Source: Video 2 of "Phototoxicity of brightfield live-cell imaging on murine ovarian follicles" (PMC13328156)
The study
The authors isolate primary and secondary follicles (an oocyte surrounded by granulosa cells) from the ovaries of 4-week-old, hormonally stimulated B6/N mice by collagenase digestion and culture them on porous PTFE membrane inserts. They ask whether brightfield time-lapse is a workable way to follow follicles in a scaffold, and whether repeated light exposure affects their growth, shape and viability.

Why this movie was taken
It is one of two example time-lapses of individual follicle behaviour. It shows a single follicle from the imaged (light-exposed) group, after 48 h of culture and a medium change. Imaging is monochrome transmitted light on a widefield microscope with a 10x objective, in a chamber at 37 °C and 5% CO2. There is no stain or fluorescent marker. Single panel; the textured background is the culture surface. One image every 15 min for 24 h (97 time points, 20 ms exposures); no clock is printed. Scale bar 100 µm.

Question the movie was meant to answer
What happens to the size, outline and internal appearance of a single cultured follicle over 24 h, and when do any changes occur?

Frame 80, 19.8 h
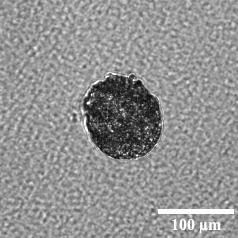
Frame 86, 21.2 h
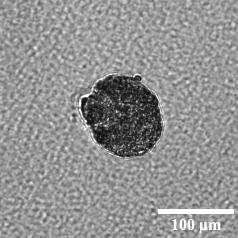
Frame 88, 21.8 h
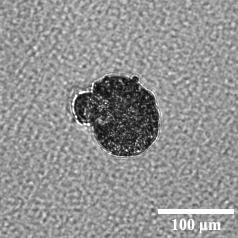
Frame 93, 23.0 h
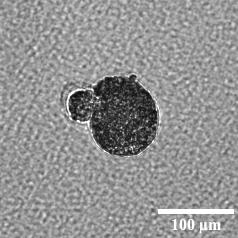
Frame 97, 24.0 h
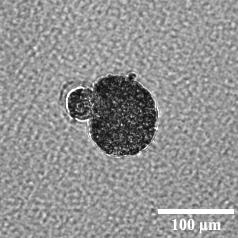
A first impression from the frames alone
A small, shrinking follicle abruptly half-expels its presumed oocyte, then stalls. Seen: after about 20 h of slow change the wall bulges from about 20.5 h. A smooth lobe advances fastest between 21.2 and 22.2 h, then stalls from about 22.5 h at roughly 43 µm wide, still broadly attached. The interior ring disappears from the main body as the lobe forms. Known from the notes: rat follicles on flat plates often rupture at 200–250 µm, about twice this size, by outgrowing the wall. Inference: this follicle lost area beforehand, so growth pressure is an unlikely driver. Contraction of granulosa or attached theca cells around a local basement membrane failure would fit the fast onset and the stall about half way, once the squeezed equator has passed the opening.

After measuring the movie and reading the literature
Failing mouse follicle pushes out its egg
In one small cultured mouse follicle that lost about a tenth of its outline area over 20 hours, the presumed egg drew closer to the wall and then slid about two-thirds of the way out in roughly two hours, an event the authors already show and describe as a way follicles die.

This rests on one event in one follicle. The force behind it cannot be tested here, and my tracking test against rolling did not succeed.

What is seen is solid. Drift is at most 0.6 px and no frames repeat. The follicle loses about 11% of its outline area by 20.5 h at three thresholds, while the pair in the other movie gains about 16%. A lobe then emerges: its edge moves fastest near 21.5 h, about 5 µm per 15 min, and plateaus from about 22.75 h. Under a sphere model 67-73% is outside by then, so 'half-expelled' is a little low, and the plateau follows passage of the equator.

The lobe is very probably the oocyte. Its fitted circle, 41-43 µm, matches the earlier ring of about 47 x 42 µm, although its measured chord is only 35-38 µm. The ring beats scrambled nulls at 10 of 11 times up to 21.0 h, missing at 20.0 h, is misplaced at 21.25 h, and is undetectable in the body after exit. A nucleus-like circle in the lobe is judged by eye. Nothing is stained.

Before the bulge, ring centre-to-wall distance falls from 44 to 31 µm by 16.75 h and about 18 µm by 20.5-21 h. So the exit has a slow prelude, unless the follicle also turned. Short-lag tracking missed the ring's own motion and is withdrawn. Long-lag tracking finds the ring moving but gives mixed results elsewhere, with an upper-right block moving about as far. Rolling stays at about 10%.

The driver is open. Growth pressure is unlikely in a shrinking follicle. Contraction is possible, but shrinkage eased before the exit, and body narrowing during it also fits a body closing up as it empties. Passive recoil through a weakened wall fits at least as well.

The source paper reports the event: Fig. 5b shows this follicle shrinking and its oocyte being extruded, and the text calls this dying. Extruded oocytes are a scoring class and occur in light and dark groups; Fig. 7 shows M4 is rare in both. An earlier mouse study reports that follicles of 85-115 µm that did not grow usually extruded their oocyte. Contraction before rupture is established in large ovulating follicles.

What is left as new is one time course. Many follicles, laminin and zona labels, 3D imaging and myosin inhibition would be needed to say more.

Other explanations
1. Lost oocyte-granulosa adhesion with passive recoil through a weakened wall, about 45% as driver. For: hours of approach to the wall, collagenase isolation, 'losing connection with the oocyte' in the paper. Against: nothing labels adhesion or basement membrane; untested.
2. Active granulosa or theca contraction (the reader's), about 30% as driver. For: prior shrinkage and slowing after the equator passes. Against: shrinkage eased before exit (-93 to -47 µm²/h), and slowing after the equator is also expected of passive recoil. No inhibitor test.
3. Already exposed oocyte rolling into profile, about 10%. Short-lag texture tracking FAILED its positive control (ring block -1 µm while the template moved about -7 µm), so my earlier use of it is withdrawn. Long-lag tracking does detect the ring (-5 px, 10-16 h) but is mixed elsewhere: right block -1 px (ncc 0.66), upper-right -4 px (ncc 0.89), lower blocks -8 and -10 px at poor ncc (0.57, 0.48). Some of this leans towards rolling. The fixed top bleb cannot exclude turning about a vertical image axis. Against rolling: ring and outline both sharp early, and the body narrows as the lobe grows.
4. Granulosa herniation or bleb, about 8%. Against: size match, ring loss, internal structure.
5. Focus, drift or threshold artefact, under 2%.

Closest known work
Nearest: PMC13328156 (source, opened) - the same movie and event, named as oocyte extrusion in a shrinking, dying follicle; no kinetics or mechanism.
Nearest outside the source: PMC6427888 (opened) - mouse follicles of 85-115 µm in alginate; those that did not grow and reach antral stages usually extruded their oocyte, shown as a mode of follicle death. Differs: gel culture, no continuous imaging of the exit in the passages read.
PMC11567896 (opened) - live ovulation of isolated mouse antral follicles (300-500 µm): expansion, smooth-muscle contraction, rupture; contraction tested with blebbistatin and Y-27632; oocytes move only in the final hour. Differs: hormone-triggered and antral.
Opened, keyword search only, no relevant passage found: PMC3033320, PMC8268951, PMC7253941, PMC12688028, PMC9549656. Not opened: PMC10403547 (surface tension in cell sorting), a lead only.
Left as new: only the 15-min time course of one exit and the preceding approach to the wall.

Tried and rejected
Opening-based lobe area kept part of the lobe in the body; replaced by circle and ellipse fits. Free-ellipse ring fits were unstable after 18 h; replaced by a fixed template with single-frame repeats and scrambled nulls. A first run of the null test returned no output and was rerun. Short-lag texture tracking failed its positive control and is withdrawn as evidence against rolling; the long-lag version is mixed. No volume balance was attempted because depth is unknown.

